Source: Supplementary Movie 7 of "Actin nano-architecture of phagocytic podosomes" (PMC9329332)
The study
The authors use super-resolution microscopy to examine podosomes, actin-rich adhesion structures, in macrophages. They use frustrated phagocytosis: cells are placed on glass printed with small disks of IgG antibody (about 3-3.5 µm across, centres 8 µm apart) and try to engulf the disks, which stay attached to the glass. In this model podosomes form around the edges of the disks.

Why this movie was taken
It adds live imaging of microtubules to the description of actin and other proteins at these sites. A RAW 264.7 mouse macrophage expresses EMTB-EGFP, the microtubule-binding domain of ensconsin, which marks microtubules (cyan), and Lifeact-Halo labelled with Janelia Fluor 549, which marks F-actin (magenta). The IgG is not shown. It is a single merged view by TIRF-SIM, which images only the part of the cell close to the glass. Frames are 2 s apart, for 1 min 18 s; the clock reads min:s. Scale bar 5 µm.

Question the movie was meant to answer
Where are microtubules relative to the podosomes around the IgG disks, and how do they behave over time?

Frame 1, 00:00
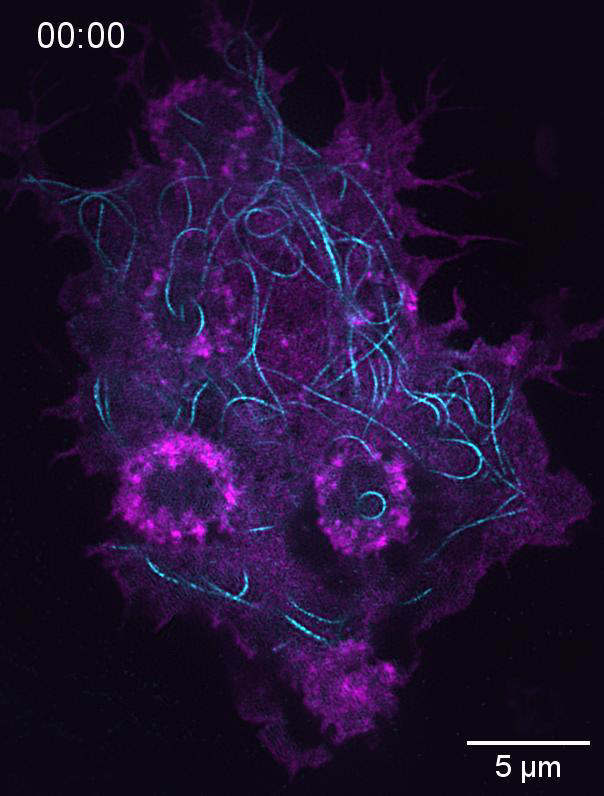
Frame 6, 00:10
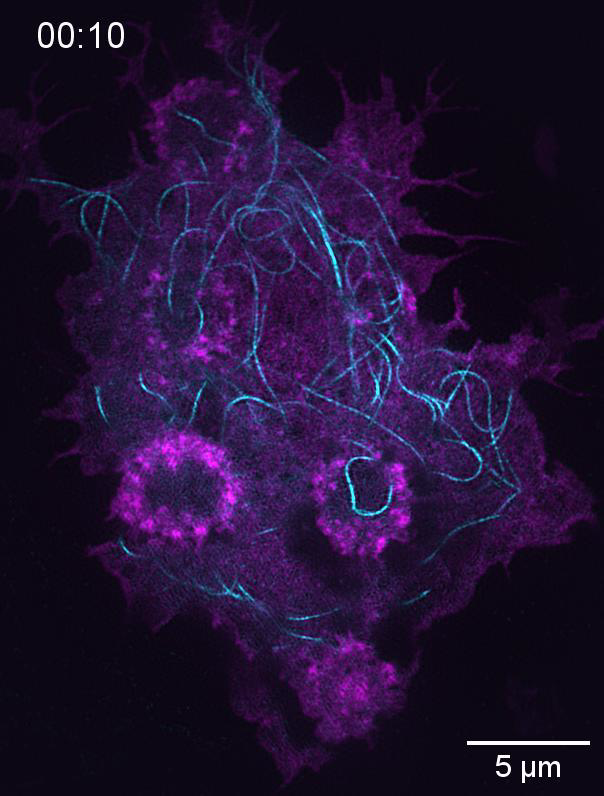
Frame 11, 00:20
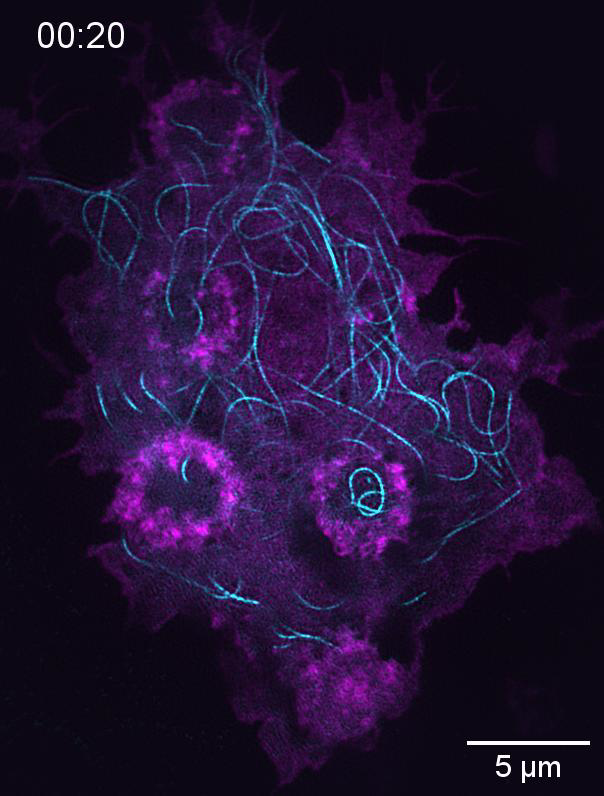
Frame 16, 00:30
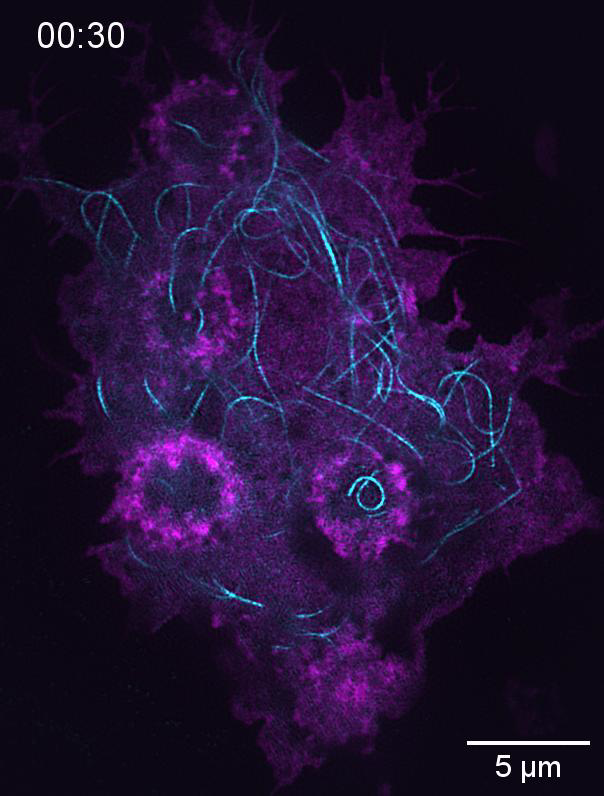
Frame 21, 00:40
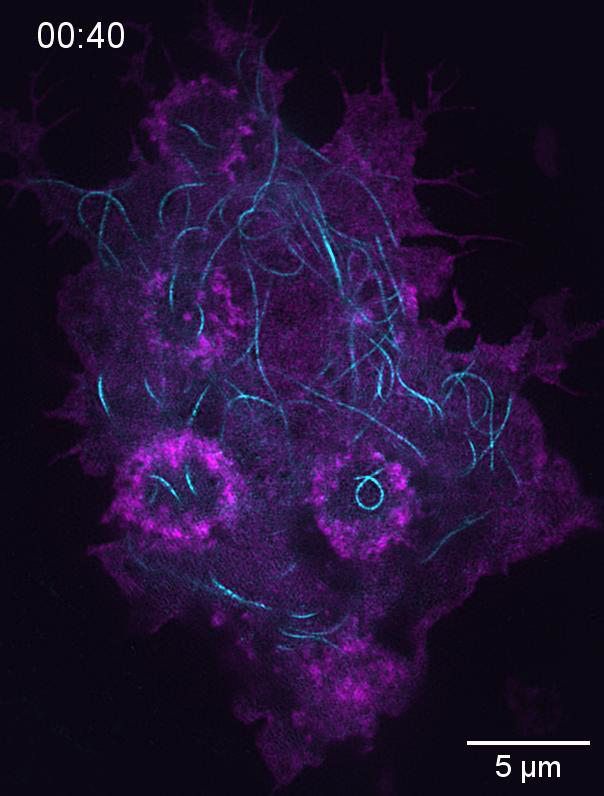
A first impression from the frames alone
Microtubules in the dense rings' centres are restless while cortical microtubules a few micrometres away hold still. Seen: in the dense rings, microtubules coil, unwind, appear and vanish within 2-10 s. Over the same 78 s, the long diagonal filament beside the right dense ring, the arch between the rings and the long filament running down from the patchier ring stay almost in place. The hooked microtubules in the patchier ring change less than those in the dense rings. The notes describe fast turnover but do not compare it with this stable population in the same cell and optical layer. Known from other work: motors at the membrane can glide or bend microtubules, and cortical linkers can hold them. Inference: the actin-cleared membrane of a mature podosome ring may be mechanically different, with active motors, few static linkers, or a membrane height that moves filaments in and out of view. This would be a local property of the phagocytic site, not general microtubule dynamics. Two dense rings in one cell is a small sample.

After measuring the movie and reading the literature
Restless microtubules in podosome rings, but not only there
In one macrophage, microtubules inside two dense actin rings shift far more than selected long filaments nearby, but similar-length microtubules along the cell's lower edge, outside any ring, are about as restless, so this is not special to the rings.

Macrophages on IgG discs build rings of podosomes, and this movie shows microtubules moving inside them. The first reader contrasted two dense rings with still filaments nearby and suggested a mechanically special membrane.

That contrast is real for the filaments named. Over 20 s, 87-93% of pixels on three of three still filaments kept a microtubule within 0.12 µm, against 32% and 48% in two of two dense rings. Drift and repeated frames do not explain it.

It is not specific to dense rings. With isolated ends and matched visible length, the left ring scored 0.33 against 0.42 at the bottom edge of the cell, and the right ring 0.53 against 0.56, with overlapping intervals. There is no ring at that edge. One of three patchy rings was also restless, two were not, and the right dense ring's 10 s persistence rose from 0.43 to 0.82 while its podosomes remained. The left ring was below the bottom edge before matching (difference -0.18).

One result went against my own first account. I had proposed that short, free-ended filaments explain everything, but matched filaments in the rest of the outside area stayed in place (0.71 and 0.89). The cell is therefore a patchwork, and what makes an area restless is unknown. The comparison is one cell, two dense rings and a handful of filaments.

Mechanism is untested. In Movie 8 one EB3-marked growing end turns about 350 degrees inside one ring in 20 s at a mean of 0.26 µm/s, so growth with steering occurs, but comet speed and turning did not differ inside and outside (26 v 174 tracks). In Movie 7 the traced contour in the right ring gains 2.2 µm in 2 s, more than one such end could supply, so entry into the TIRF layer, sliding or several ends must add to it. Left-ring filaments fade and reappear. A myosin ring described inside the podosome circle is another candidate that no movie tests with microtubules.

The paper already says microtubules move within rings and cannot escape; its microtubule figure was removed in review, and figures 7, 8 and 9 show none. Curved, abruptly displaced microtubules near the membrane are known with the same marker in adipocytes. What remains is a small regional comparison. Tubulin-labelled filaments tracked with height in many rings and cells, each compared with interior and edge, would decide.

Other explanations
1. Ring centre mechanically special (motors, few linkers). For: both dense rings are below the rest of the outside after matching; left ring below the bottom edge unmatched. Against: matched bottom-edge filaments overlap both; 2 of 3 patchy rings ordinary; right dense ring settles. No motor or linker imaged. About 0.2.
2. Only height change. For: fading and sudden entry; ring ridges are brighter (45 and 26) than diagonal and arch (20-21), so depth is not equal. Against: right coil changes shape while bright; bright-ridge matching does not remove the gap; right-ring actin and EMTB background do not follow microtubule content (0.14, -0.15). Left-ring EMTB background does correlate (0.52), which leaves height open there. About 0.1 as sole cause.
3. Myosin II forms a ring inside the podosome circle (radius 1.06 µm, Fig 8) and might push or confine filaments. Not imaged with microtubules; untested, about 0.1.
4. Short or free-ended filaments as the sole cause: tested and came out against.
5. Drift, noise or repeated frames as the cause: under 0.05. Choice of unusually still comparison filaments did exaggerate the contrast.

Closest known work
Nearest: PMC9329332 (opened, passages), same movie: moving, trapped microtubules. Left as new: only the measured regional comparison, in one cell.
PMC3423385 (opened): adipocyte TIRF including 3xGFP-EMTB; curved microtubules with abrupt displacements, persisting when polymerization, actin or dynein was disturbed. Same marker and behaviour; no podosome rings. It also warns against assuming growth is the cause.
PMC6608937 (opened): T-cell synapse, actin clearance promotes dynein accumulation; precedent for rival 1, not microtubule coiling in a macrophage ring.
PMC9866147 (opened): macrophage microtubules rearrange dynamically, notably in lamellipodia-forming regions, and exclude actin accumulation; fits a restless edge; no disc rings.
PMC4739764 (opened): cortical dynein needs actin in neurons, against assuming more active dynein where actin is low.
PMC12111861 and PMC9560619 (opened): the word occurs only in references.

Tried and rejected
Free ends and short length as the explanation: my first report's main account, tested in a check and rejected as sufficient. Ring actin or EMTB background as a height readout: no match in the right ring, 0.52 in the left against a slowly rising background, inconclusive. EB3 speed and turning: no difference. Looser EB3 linking mixed in stationary spots and was replaced; it had given faster moving comets in some rings (lr 0.24, ll 0.32, ur 0.24 µm/s v 0.18 outside, few tracks), not upheld in a check. Right-corner matched sample too small (10 observations). Random-disc ranks are not independent.

